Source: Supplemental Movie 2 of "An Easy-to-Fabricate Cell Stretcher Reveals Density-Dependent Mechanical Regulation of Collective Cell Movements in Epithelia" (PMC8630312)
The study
The authors build a low-cost device that stretches a cell monolayer along one axis while it is imaged. Cells grow on a thin, clear silicone membrane coated with collagen I; vacuum in two side chambers pulls the chamber walls outward and stretches the membrane. They also wrote MATLAB code to measure the strain of individual cells from images.

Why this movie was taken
To supply images for measuring strain cell by cell. It shows a live monolayer of MDCK cells (dog kidney epithelial line) stably expressing E-cadherin-RFP, a cell-cell adhesion protein that marks the plasma membrane and so outlines each cell (grey, single panel). Cells were plated 20 h before imaging. One image was taken at each vacuum step of about 3.5 kPa, from 0 to 70 kPa (21 frames), at 40x. The movie legend gives 5 s between images; the Methods mention one-minute steps and other objectives, so timing and magnification are somewhat uncertain. No scale bar, clock or stretch direction is marked in the frames. Focus could be adjusted by hand between steps.

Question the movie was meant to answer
Do the size, shape or position of individual cells change as the vacuum is raised, and if so in which direction and by how much?

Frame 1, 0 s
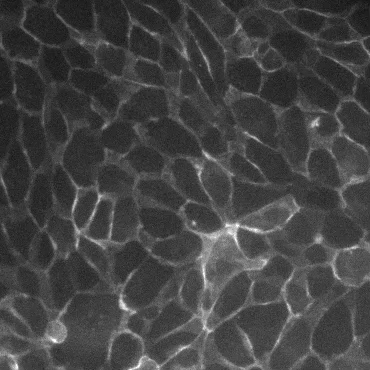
The MDCK cells form a continuous epithelial sheet, bound to one another by E-cadherin and, through integrins, to collagen I on the silicone. E-cadherin's extracellular domains bind their counterparts on neighbouring cells, while its cytoplasmic tail connects through catenins to actin. In other work, these junctions carry tension between cells and respond to pulling. Each vacuum step should stretch the membrane, and the matrix adhesions should pass that strain into the cells. The experiment asks how far each cell follows it by elongating, changing area or moving with its substrate.

At 0 kPa the sheet is confluent: E-cadherin-RFP outlines closely packed cells with no obvious gaps. Even before loading, the cells are far from uniform, ranging from small polygons to narrow spindles and one very broad cell, so strain must be measured against each cell's own starting shape. Reporter level also varies, with a few bright cells meeting at a strongly labelled junction; this probably reflects uneven expression and overlapping membranes rather than higher tension. Broad, hazy borders suggest sloping lateral membranes, though defocus could contribute. Bright intracellular spots may be E-cadherin in vesicles, and the small round bright cell beside the broad one may be dividing or being extruded. These distinctive cells and junctions provide landmarks for tracking displacement.

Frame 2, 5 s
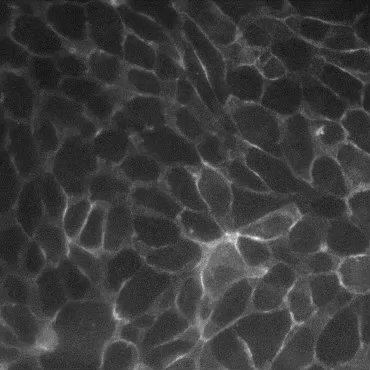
The sheet is being carried by its substrate and stretched mainly along one axis, the field's horizontal. Cells on opposite sides of the bright central junction move away from it in opposite directions, while the whole sheet also slides by a similar amount perpendicular to that axis. The slide is rigid motion of the membrane; the separation is strain, about 6% from this single step, with no measurable change across the perpendicular axis. Individual cells widen only subtly, but by a matching amount: the two narrow, strongly labelled neighbours together gain about 5%.

Neighbours stay the same and E-cadherin contacts show no visible gaps, so the cells probably deform passively with the silicone through their integrin adhesions, as junctions transmit load between them. Seconds would be too short for much rearrangement, though the step timing is uncertain.

Many borders, the small round cell and the vesicle-like spot look fainter or blurrier, most likely because the membrane shifted in focus, so this is not evidence of E-cadherin loss or junction weakening.

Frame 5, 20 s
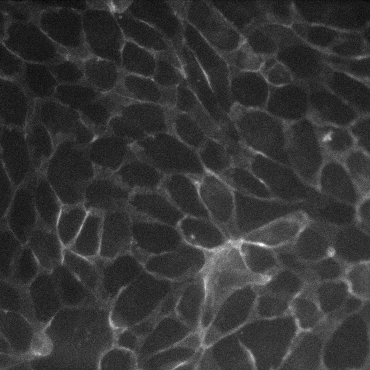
The sheet keeps stretching along the same axis, up to about 14 kPa if the steps ran as planned, but each of these three steps adds under 2%, far less than the first step did. Cells on either side of the bright junction moved about 5% farther apart in all, while spacing along the perpendicular axis did not measurably change. The common sideways slide also continues, so a cell's displacement mixes transport with strain.

Individual cells now visibly share the load: the two narrow, strongly labelled neighbours together widen by about 5%, and the wedge-shaped cell at the bright junction lengthens by a similar 4-5%. Similar cell and sheet strains fit stretch passing from silicone through integrin adhesions into the cells, rather than cells slipping on collagen.

The cells I can follow keep their neighbours and no gaps open, as expected if E-cadherin junctions hold. Several previously hazy borders on the narrow cells' side and a vesicle-like spot have sharpened again, supporting a focus shift rather than E-cadherin loss.

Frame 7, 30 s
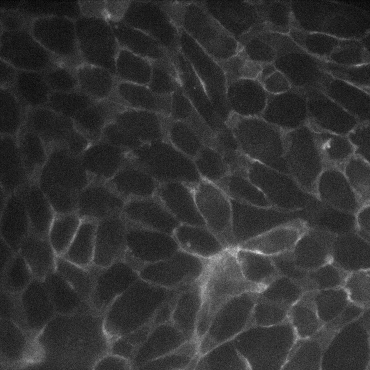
The sheet stretches farther along the same axis over two more vacuum steps, nominally to about 21 kPa. The gap between the two narrow, strongly labelled cells and the bright-spotted cell on the opposite side of the field grows by roughly 2%, with spacing across that axis unchanged. Separation increases in both steps, slightly less in the second, whereas about two thirds of the perpendicular slide comes in the second. That mismatch strengthens the case that the slide is transport of the membrane rather than cell strain or migration.

The wedge-shaped cell lengthens by about 2%, while any widening of the paired narrow cells is too small to resolve. At this step size single cells are close to my measurement error, though still compatible with stretch transmitted through matrix adhesions. Trackable neighbours remain together without visible gaps, so their junctions probably bear the added load.

Borders blur mainly on the side of the narrow cells while several on the opposite side stay sharp, suggesting membrane tilt or uneven height rather than local E-cadherin loss.

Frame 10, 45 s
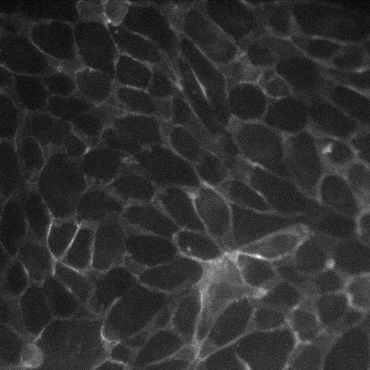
The sheet is still stretching along the same axis, but the gain over these three nominal vacuum steps is small, about 1% in all. The membrane is responding less to each added vacuum step, and the cells follow it. The authors' companion simulation of the device suggests why: the membrane in the side chamber bulges until it meets the chamber roof, and the strain of the culture membrane rises ever more slowly as that happens. Changes in single-cell width are too small to separate from error.

The main motion is again the perpendicular slide, which shrinks from step to step as the stretch does and carries the whole field together, consistent with membrane transport rather than migration.

Focus has swapped sides: borders around the narrow cells sharpen while those opposite blur, reinforcing tilt or refocusing over E-cadherin loss. A hazy bright patch beside the broad cell resolves again into a round cell. The short process of the bright cell beneath the central junction has lost its distinct lower edge and ends in a compact bright tip; this may be a small local shape change or a slope leaving focus. Traceable neighbours stay joined without visible gaps, so the junctions appear to hold.

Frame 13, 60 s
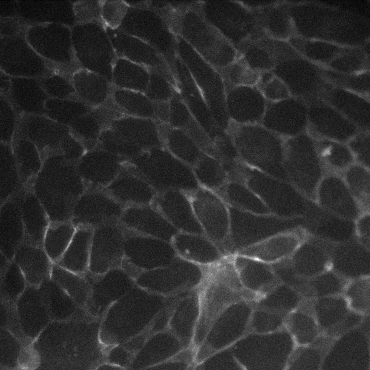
The sheet keeps lengthening along the same axis, but slowly: the paired narrow cells and the bright-spotted cell separate by about 0.7-0.8% over three more steps, nominally to about 42 kPa. Two successive intervals of small gains strengthen the idea that each vacuum step now yields less strain. The limit is probably in the device, since its simulated culture membrane also gains almost nothing by this pressure, and silicone is generally far stiffer than an MDCK monolayer, so cell stiffening should hardly restrain it. Without a marker on the membrane, however, slight slippage on collagen cannot be excluded.

The cells also share a small drift, both along the stretch axis toward the narrow cells' side and across it. Cells on that side move farthest along the axis, as expected when uniform stretch is added to rigid transport, so migration need not be invoked.

The wedge-shaped cell's length changes too little to distinguish from error. Traceable neighbours remain joined without visible gaps, and the changing border sharpness across the field again looks like focus rather than E-cadherin redistribution.

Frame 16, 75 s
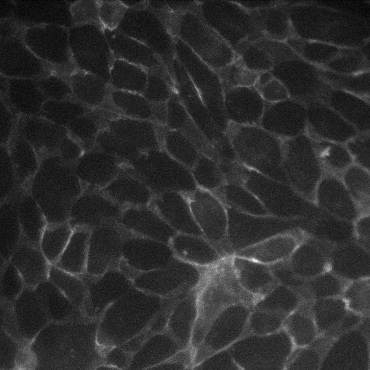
The sheet is now almost holding its length, although the vacuum nominally rises to about 52 kPa. It gains only about 0.5% more, too little to see in any one cell, while it drifts slightly toward the narrow cells' side; the wedge-shaped cell shows no measurable lengthening.

The cells neither spring back nor lose their neighbours, as expected if their matrix adhesions keep them at the length set by the silicone. The vesicle-like spot also keeps its place within its cell.

One contact does change. The border between the bright cell beneath the central junction and the small dark cell beside it breaks up from a smooth line into beads near the junction and fades farther along, while that small cell's other borders stay as clear as before. A general loss of focus would dim them all, so E-cadherin may be clustering at this contact, though a local tilt of the border could look alike in one plane. So cells at nearly fixed length may still remodel. Elsewhere borders blur and sharpen unevenly, most likely through focus, and no gaps are visible. E-cadherin-RFP does not report tension, so steady length does not mean steady force.

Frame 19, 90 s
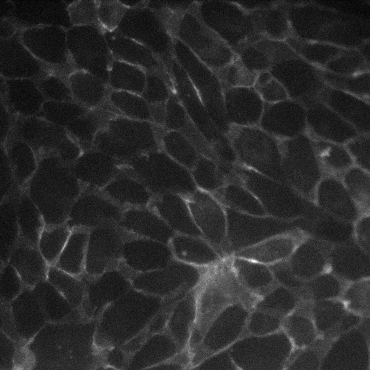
The monolayer is essentially held at its stretched length, although the vacuum nominally reaches about 63 kPa. It gains only about 0.4-0.5% more, and the wedge-shaped cell shows no clear lengthening.

The cells first drift together along the stretch axis toward the bright-spotted cell's side, then return in the last step without springing back in length. Crawling cells would hardly reverse in concert this fast, so the membrane or stage probably carried them, and displacement alone would misstate their strain. Total stretch is now about 17%, most of it gained in the first third of the pressure range, as expected if the device is approaching its limit.

The beaded border of the bright cell now loses its middle stretch: E-cadherin-RFP remains in a clump by the central junction and in a broken tip at the far end, with no distinct line between. The neighbouring borders keep their contrast, and the line does not return when focus changes elsewhere. E-cadherin has probably redistributed along this one contact, or the contact has tilted out of the plane. No dark gap opens, so this is not evidence of rupture. Other traceable contacts persist.

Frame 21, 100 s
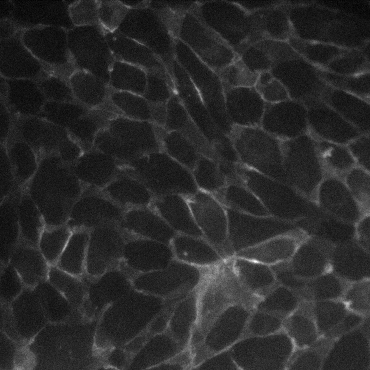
The monolayer finishes the ramp at essentially constant length. Over the last two steps, nominally to 70 kPa, it lengthens by only about 0.3%, and the wedge-shaped cell does not measurably lengthen. The whole sheet drifts toward the narrow cells' side in the first step and back slightly past its starting position in the second. Because cells and junctions move together and reverse, this again looks like membrane or stage movement, not migration.

The added vacuum therefore produces little further cell strain, probably because the device has reached its limit. The traceable cells keep their neighbours and show no gaps, consistent with intact adhesions holding them near the roughly 17% stretch gained mostly early in the ramp. The exception to the steady E-cadherin pattern is still the bright cell's contact with the small dark cell: its clump by the central junction and its broken tip remain, and the line between them has not come back, so the change is more than a passing blur.

In other work, MDCK II cells stretched uniaxially regained their shape on release, although raised cortical tension persisted (PMC9395404). Since this movie ends under load, it cannot show whether these cells would recoil or had already remodelled their actin and junctions to the new length.

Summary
MDCK cells grip collagen-coated silicone, probably through integrins, and hold one another through E-cadherin, so membrane strain should reach each cell through its base while junctions keep the sheet continuous. At 0 s the sheet is confluent and varied in shape. Most stretch comes early: the sheet lengthens by about 6% in the first step, 11% by 20 s and 14% by 30 s (nominally 21 kPa). It then slows, reaching about 15% at 45 s, 16% at 75 s and 17% at 100 s. This plateau probably reflects the device rather than stiffening cells: in the authors' simulation the culture membrane's strain flattens in the same way once the side-chamber membrane meets its roof.

The whole sheet also slides across the stretch axis, mostly before 45 s, and later drifts back and forth, as expected for membrane or stage movement rather than migration. Traceable cells keep their neighbours, with no visible gaps. Border blur comes and goes unevenly, and overall brightness falls by about a third, including the dark background; focus, bleaching and spreading of the membrane could all contribute, so neither shows E-cadherin loss. One contact behaves differently: from about 60 s the bright cell's border with a small dark neighbour beads, then loses its middle stretch and does not recover. Junction tension and recoil remain unmeasured.

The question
Yes: cells change size, shape and position, mainly along the field's horizontal axis. Between 0 and 100 s the sheet lengthens about 17%; outlined cells widen by a median of about 15%, the paired narrow cells together by about 14% and the wedge-shaped cell by roughly 11%. Spacing across the axis changes by well under 1%, so projected cell area rises, by a median of about 11% in rough outlines and up to 17% if cells follow the sheet exactly. Outlines of single cells scatter too widely to tell real cell-to-cell differences from error. Cells also move by shared transport, which must be subtracted. The 0, 5, 20 and 45 s frames show most of the change; 75 and 100 s show the plateau. Without membrane markers, a scale bar or certain timing, exact single-cell strain and rates remain unresolved.

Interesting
1. The sheet lengthens without transverse narrowing, so cells gain projected area, probably by thinning or unfolding surface membrane. In other work, MDCK II cells stretched about 15% along one axis gained about 13% area and lost microvilli (PMC9395404). I am confident about the spacing, but not the mechanism here. Confocal stacks with membrane and volume dyes, alongside beads in the silicone, could test it.

2. About six cells appear to converge on the bright central junction, which persists, yet one border of the bright cell beneath it breaks into a clump by the junction and a ragged tip late in the ramp, while neighbouring borders stay clear. E-cadherin may be clustering or being internalised at a loaded contact, or the border may have tilted out of the plane. The local change is clear; its cause is a guess. Z-stacks, an actin or vinculin marker, an E-cadherin tension sensor and an unstretched time-lapse could distinguish these.

3. The small round bright cell travels with the sheet but does not widen as its neighbours do. It may be dividing or being extruded, with less basal attachment and therefore less strain. My confidence is low because it is often out of focus and partly leaves the field. DNA and caspase markers, integrin-adhesion imaging and 3D tracking during stretch and release would test this.

